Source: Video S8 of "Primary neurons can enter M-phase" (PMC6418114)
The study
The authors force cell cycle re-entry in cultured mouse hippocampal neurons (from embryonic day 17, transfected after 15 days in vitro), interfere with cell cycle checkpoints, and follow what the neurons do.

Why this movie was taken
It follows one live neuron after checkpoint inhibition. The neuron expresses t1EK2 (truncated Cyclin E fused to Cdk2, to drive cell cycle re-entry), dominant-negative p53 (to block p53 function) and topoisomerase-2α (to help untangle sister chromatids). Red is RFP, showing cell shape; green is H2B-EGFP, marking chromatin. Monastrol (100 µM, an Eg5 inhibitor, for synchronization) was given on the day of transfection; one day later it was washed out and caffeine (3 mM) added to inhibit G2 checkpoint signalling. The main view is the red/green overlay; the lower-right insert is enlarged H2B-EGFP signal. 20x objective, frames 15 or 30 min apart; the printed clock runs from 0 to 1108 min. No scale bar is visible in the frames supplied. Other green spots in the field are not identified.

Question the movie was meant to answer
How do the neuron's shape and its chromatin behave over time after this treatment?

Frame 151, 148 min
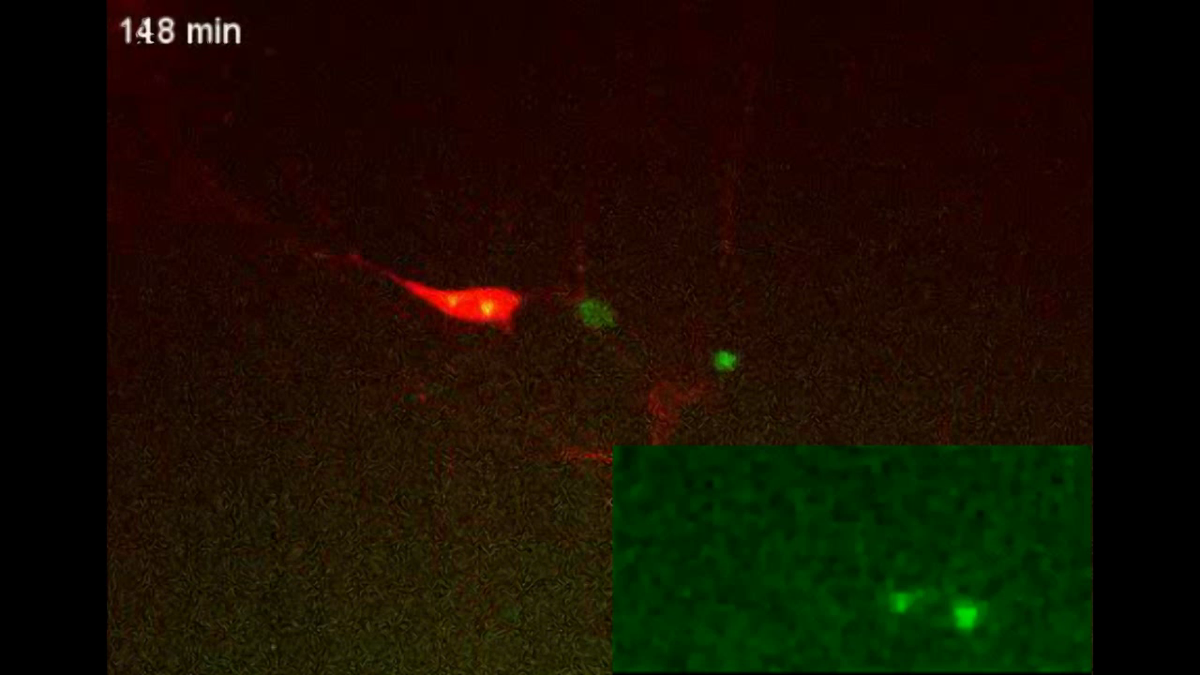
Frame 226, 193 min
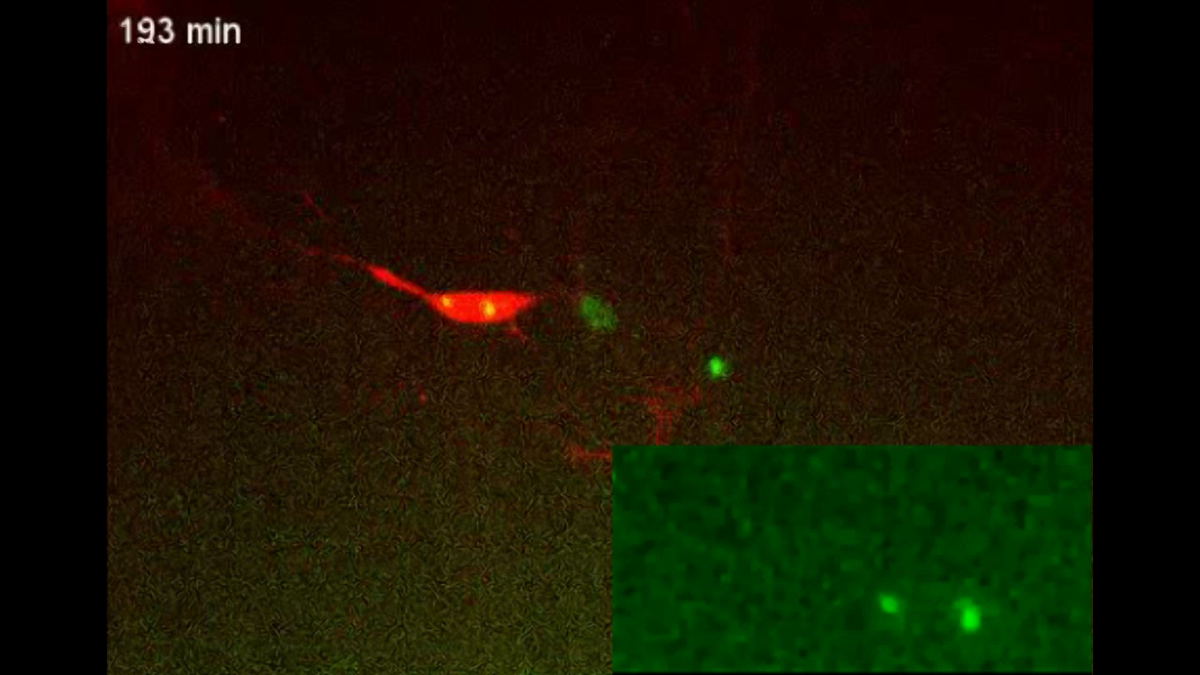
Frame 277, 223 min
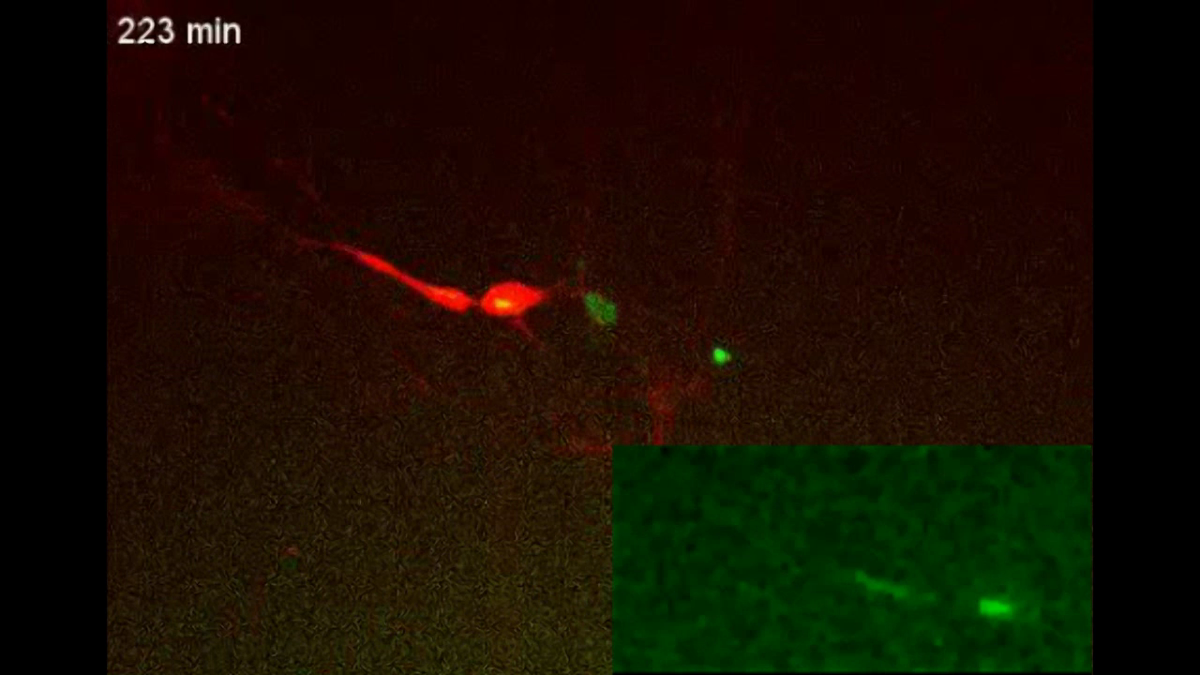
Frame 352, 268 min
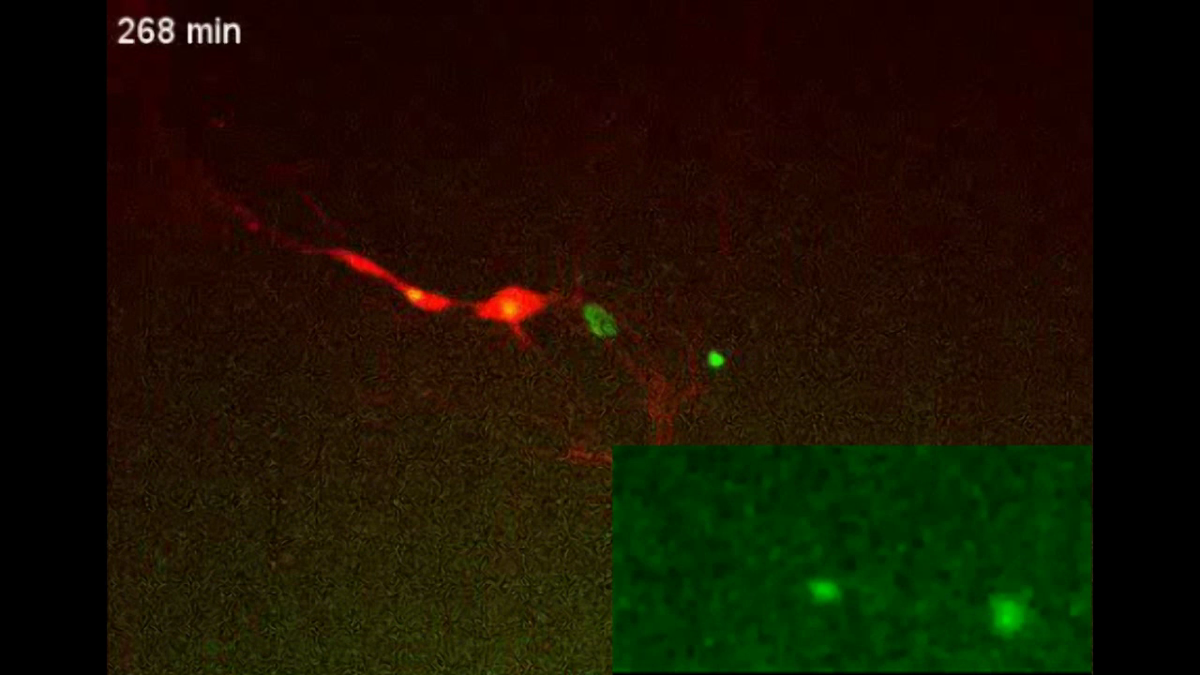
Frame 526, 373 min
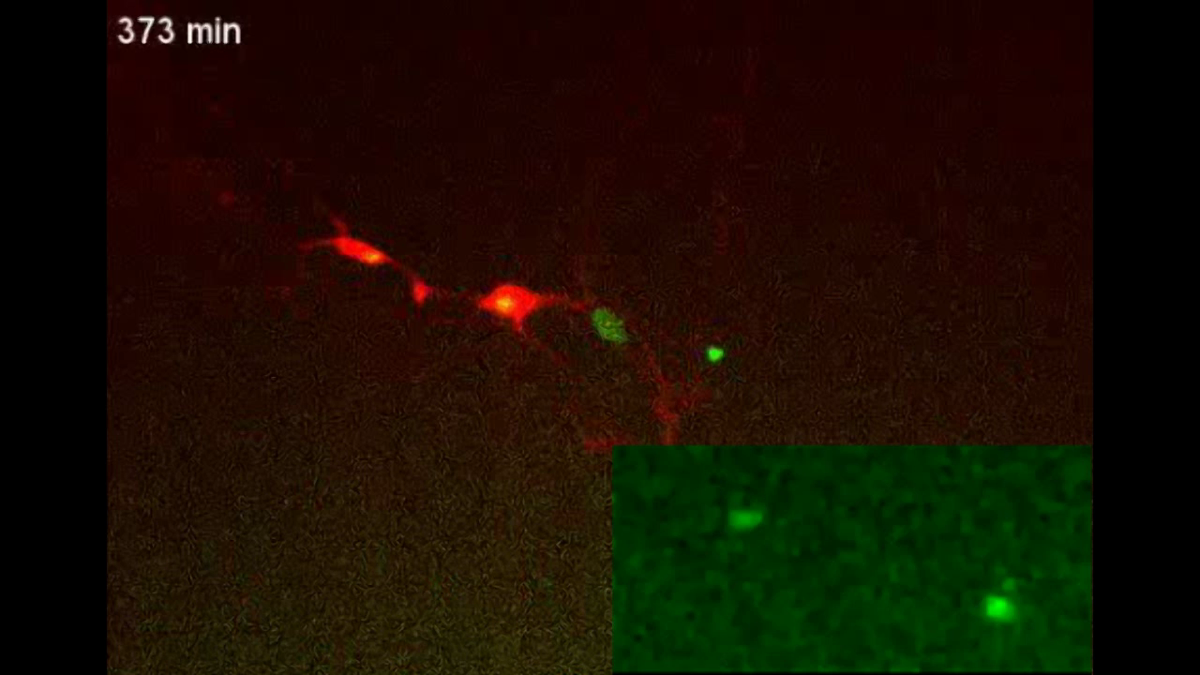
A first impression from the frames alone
A cytoplasmic swelling forms in the neurite before the furrow, and the chromatin later moves into this region to make the new cell body. Frames: a swelling separated from the soma by a narrow base is present in the long neurite at 193-208 min, before the soma pinches at 208-223 min. The chromatin first sits in the swelling beside the neck (253-268 min), then moves out to the next swelling by about 343 min, where the new soma persists. Established: in migrating neurons, a swelling of the leading process containing the centrosome often precedes nuclear movement. Inference: the forced division may hand over to a nucleokinesis-like program, with the outer spindle pole or its microtubules in the swelling. This would explain chromatin transport continuing about two hours after furrowing. Continuity between the early and the later swelling is inferred.

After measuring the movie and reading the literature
Half a dividing neuron moves into its neurite
In one mouse neuron forced to divide, a bulge of cytoplasm appeared in a neurite before the cell pinched in two, and over the next two hours that half's cytoplasm and chromatin moved together into the bulge; the cause is untested and the other complete division filmed did not do this.

First the limits. This is one neuron and one event; the only other complete division on film, S9, shows neither the swelling nor the travel. The tests that would establish a nucleokinesis programme, namely centrosome, microtubule or nuclear-envelope labels and motor inhibition, cannot be run here. The one prediction that could be tested came out against active pulling, within error.

What is seen in Video S8 is clear. Chromatin is in separate masses by 120-133 min. A swelling stands in the long neurite at 178-208 min, over a narrower base, and the soma pinches only at 223 min. From 178 min the swelling can be followed in small steps to where it settles at 253-268 min, and its position barely depends on threshold. So the early swelling is the later outer lobe, which the first reader had only inferred. The chromatin first lies in the lobe beside the bridge, passes the constriction at 298-313 min and stops by 343-358 min; the other daughter's chromatin and the remnant stay put, and the green-only insert agrees.

Does the chromatin move through the cytoplasm, or with it? The share of the left half lying distal to the chromatin stays at 0.53-0.61 from 253 to 343 min. Chromatin and cytoplasm move into the neurite together. Against this reading, the share drops between 223 and 238 min, the trend reverses with extreme thresholds, and chromatin travelled about twice as far as the cytoplasmic centroid at 268-328 min. Red area is also not a conserved volume.

I therefore favour bulk relocation of the half-cell into its neurite, with the force unknown. Polar relaxation at cytokinesis is a plausible start, not shown here. A migration-like programme is not excluded. Beading in a daughter that later has a pyknotic nucleus is a further caution.

In the other films, S7 becomes binucleate without it and S6 widens a process but keeps its chromatin in the soma.

The source paper prints stills of this cell that include part of the event, but the passages read do not describe it, and Supplementary Fig. S2 holds only protocols and fixed furrows. The nearest opened work is the fly rux neuron, in which one daughter nucleus enters the axon after mitosis, without cytokinesis. What remains is a well-measured single case: a bulge in a neurite before the furrow, and a half-cell that moves into it.

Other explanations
1. Nucleokinesis-like programme with a centrosome in the swelling and active pulling of the nucleus (first reader). Its decisive tests (centrosome, microtubule or nuclear-envelope label, motor inhibition) cannot be run on these movies. The one testable prediction, chromatin moving relative to cytoplasm, came out against it: fraction flat at 253-343 min, which matches the reader's own refuting condition within error. For: swelling first, then passage through a constriction, as in migrating neurons; faster chromatin than centroid. About 22%.
2. Late spindle elongation. For: the swelling lies on the division axis. Against: left chromatin moves about 79 px and the right about 12 px at 208-358 min, mostly after the furrow; no spindle label. About 8%.
3. Motor transport of chromatin as cargo, as in fly rux R8 neurons. Against: here the whole half-cell moves. About 6%.
4. Degenerative beading in a daughter that later has a pyknotic nucleus (Fig. 5b). For: beading is seen in M-phase dendrites in S3; the daughter rounds up by 958 min. Against: the bulge moves, grows and receives the chromatin. About 7%.
5. Drift or display artefact: landmarks inside the cell, several thresholds and the green-only insert speak against it. About 2%.

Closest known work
Nearest opened: PMC3510051 (passages). Fly rux R8 neurons re-enter mitosis, fail cytokinesis and send one daughter nucleus into the axon by kinesin. Same: after forced mitosis one daughter nucleus enters a neurite. Differs: fly, binucleate cell, nucleus moves without division of the cell.
PMC5532600 (review, passages opened): swelling of the leading process, nuclear elongation, nuclear movement in migrating neurons. Same: order of swelling and nucleus. Differs: no division.
PMC7401816 (passages opened): polar relaxation in C. elegans cytokinesis. Differs: no neurite.
PMC6418114 (source, opened): same cell, stills only.
Search abstracts only, not opened: PMC4289176, PMC8490981, PMC13743039.
Left as new: in one mammalian neuron that completes division, a bulge in the neurite precedes the furrow and the half-cell relocates into it. Translocation of daughters into inherited processes in progenitors is a lead from memory; the searches did not find it, so it is not ruled out as prior work.

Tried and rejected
Drift: image shifts exist, but remnant and right chromatin stay put. Threshold dependence of swelling position: small. Red bleed into green: insert agrees. Two unrelated swellings: rejected from 178 min by step size; the 163 min bulge cannot be linked with confidence. Chromatin outrunning cytoplasm: not found at 253-343 min, but the result depends on threshold (90 slightly falls, 200 rises) and the 223-238 min step goes the other way. My earlier reading that chromatin lags cytoplasm rested on the centroid and a fixed boundary; a check narrows it to moving together.
Repeat: S9 furrows at 960 min, its right-hand process is thin before the furrow, and the two chromatin masses stay about 21 px apart from 960 min to the end; 30 min sampling could miss a brief swelling. S7 becomes binucleate. S6 process widens at 570-630 min and recedes, chromatin stays in the soma, so the width method does find a visible widening.

